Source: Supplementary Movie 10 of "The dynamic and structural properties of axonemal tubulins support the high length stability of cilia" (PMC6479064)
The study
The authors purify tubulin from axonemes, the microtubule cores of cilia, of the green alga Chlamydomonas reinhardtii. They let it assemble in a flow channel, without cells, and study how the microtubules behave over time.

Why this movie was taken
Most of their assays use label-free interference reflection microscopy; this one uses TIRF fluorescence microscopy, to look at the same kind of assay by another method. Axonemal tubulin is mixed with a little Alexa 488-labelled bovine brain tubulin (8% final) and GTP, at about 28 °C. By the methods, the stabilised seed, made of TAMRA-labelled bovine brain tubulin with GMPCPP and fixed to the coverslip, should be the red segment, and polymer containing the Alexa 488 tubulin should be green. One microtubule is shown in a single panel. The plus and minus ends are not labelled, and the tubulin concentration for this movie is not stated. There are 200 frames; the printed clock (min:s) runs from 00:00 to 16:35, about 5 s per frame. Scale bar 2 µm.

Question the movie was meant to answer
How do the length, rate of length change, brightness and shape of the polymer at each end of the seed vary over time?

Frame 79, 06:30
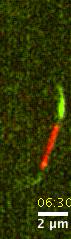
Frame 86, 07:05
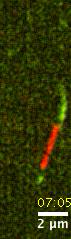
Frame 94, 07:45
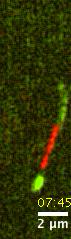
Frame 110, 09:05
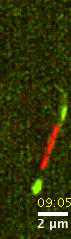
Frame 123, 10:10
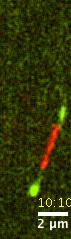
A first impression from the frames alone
Incomplete loss: most polymer goes from tip toward seed while a thin filament keeps the old reach for minutes. Seen: from 06:10 the outer part dims first, and by 06:55 the bright segment has drawn back over 1 µm, near 4 µm/min in the last 15 s. A patchy, curved filament with about a third to a half of the signal stays on nearly the same path and is detectable, with frame averaging, until about 11:35. Known: after cap loss, depolymerisation normally removes all protofilaments together back to the seed. Inference: some axonemal protofilaments stay laterally joined as a stable partial lattice after the others peel away. Bleaching alone does not fit, because the newest lattice dimmed first and quickly.

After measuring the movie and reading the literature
Shrinking ciliary microtubule leaves a thin remnant behind
When one end of one microtubule made from ciliary tubulin lost its bright outer part over about 45 seconds, a faint strand stayed at the old length for over four minutes; the source paper already describes such strands and explains them as surviving protofilaments, but this movie cannot rule out that the tube lifted off the glass.

One end of one microtubule grown from ciliary tubulin lost most of its outer brightness but left a faint strand at the old reach. The first reader saw this correctly. The source paper already describes and draws such strands. The test that would settle the cause, height above the glass, cannot be run on this movie.

The bright edge withdrew 1.5 µm between frames 75 and 84, in steps, at a mean of 2.0 µm/min and 3.5 µm/min at the end. A dim filament kept its reach: its outermost part stays above control paths until about frame 139 and is gone in frames 140-143. Seed and background are steady, which excludes focus, drift and lamp changes. Fitted amplitudes fell to 27% in the outer zone, 38% and 58% further in, and 88% near the seed; clipping makes these approximate.

Bleaching is strong, with time constants mostly of 135-155 s. It cannot cause the fast loss of the newest lattice but can cause the strand's later fading. Brightness therefore cannot be read as a number of protofilaments.

I favour partial catastrophe at about 65%. The outer zone refilled at least as brightly as before although the old lattice had been bleaching. In label-free Movie 6 one retreat left 53% of the contrast, while three bovine catastrophes left 16% or less. Movie 7 shows a dim curved tip appearing at a retreat. Movies 8 and 9 support it only by eye or ambiguously.

Lift-off of the whole tube followed by landing stays at about 28%. The later extension, at 7.0 µm/min, passes more than 1 µm beyond any visible template and stops near where uninterrupted growth would have put the tip, although a fit to the last part of growth predicts further. The next zone inward did not clearly refill brighter than before. A strand brighter at its tip than in its middle would argue against tilting, but this is clear in only one of seven time windows. Survivors curving away from the glass would reconcile most of this.

The paper says dim regions after catastrophe suggest that only some protofilaments depolymerised and cites Movies 9 and 10 as similar TIRF observations; Fig. 5 stage IV draws it. A referee asked about bending out of the plane, which this movie alone does not answer. Catch-up growth on incomplete lattices is also known in drug-treated brain microtubules (PMC8713758). What is left is a rate, a lifetime and a bleaching caveat for one event.

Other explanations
(1) Whole tube lifts out of the evanescent field, keeps growing and lands at frames 144-147 (about 28%). FOR: a lift of about 100 nm would not visibly shorten the image (inference); pre-loss growth (0.31 µm/min) extrapolates to row 62-63 at frame 148, observed 66-67 (but a fit to frames 50-75 alone predicts row 52); signal beyond row 83 stays within control maxima in all 6 windows after the loss, where a 4/13 lattice near the glass would give z about 8; tip is usually not brighter than middle. AGAINST: outer refill at least as bright as before, local rebrightening near the seed first, seed unchanged. A mixture, with surviving protofilaments curved away from the glass and growing there, fits most facts.
(2) Bleaching alone (<3%): newest lattice lost first, too fast, with a moving edge. It does explain later fading.
(3) Focus, drift, lamp (<2%): seed, background and edges constant.
(4) Separate filament or tubulin stuck to the glass along the path (about 3%): the dim tip advanced continuously from row 93 to 85 before and during the loss.

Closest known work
Nearest: PMC6479064 (opened; the source paper). Same tubulin, phenomenon and explanation, with this movie cited. Left as new: only the retreat rate, lifetime and bleaching caveat for this one event.
PMC8713758 (opened, passages): brain tubulin with stabilising drugs; some protofilaments stall while others elongate, then a faster rear comet catches up; incomplete tubes act as rescue sites. Same: partial lattice, fast catch-up. Differs: drugs and EB3, stalling rather than a micrometre-long strand after shrinkage.
PMC6742484 (opened, passages): tapered ends with unequal protofilaments, read by EB1; no long-lived remnant in the passages read.
PMC12146719 (not opened, abstract only): clusters of bent protofilaments at ends, by modelling and tomography.

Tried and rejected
Focus, drift, lamp, repeated frames. Seed tilt. Bleaching alone. Protofilament counting from brightness: abandoned because of clipping, bleaching by age and unknown height. 'Tip brighter than middle' as a general argument against lift-off: withdrawn, clear in 1 of 7 windows. 'About five bovine catastrophes leave none': narrowed to 3 measured, with residuals -23%, 13%, 16%. Steady slow regrowth in frames 108-140: edge slope -0.014 µm/min by one measure, so brightening is shown, elongation is not. First kymographs of Movies 6 and 2 had poor paths, redrawn. Movie 8 and bovine 'b' contrast measurements had control SDs larger than the signal and are not used. Movie 9 frame 73 is blank.

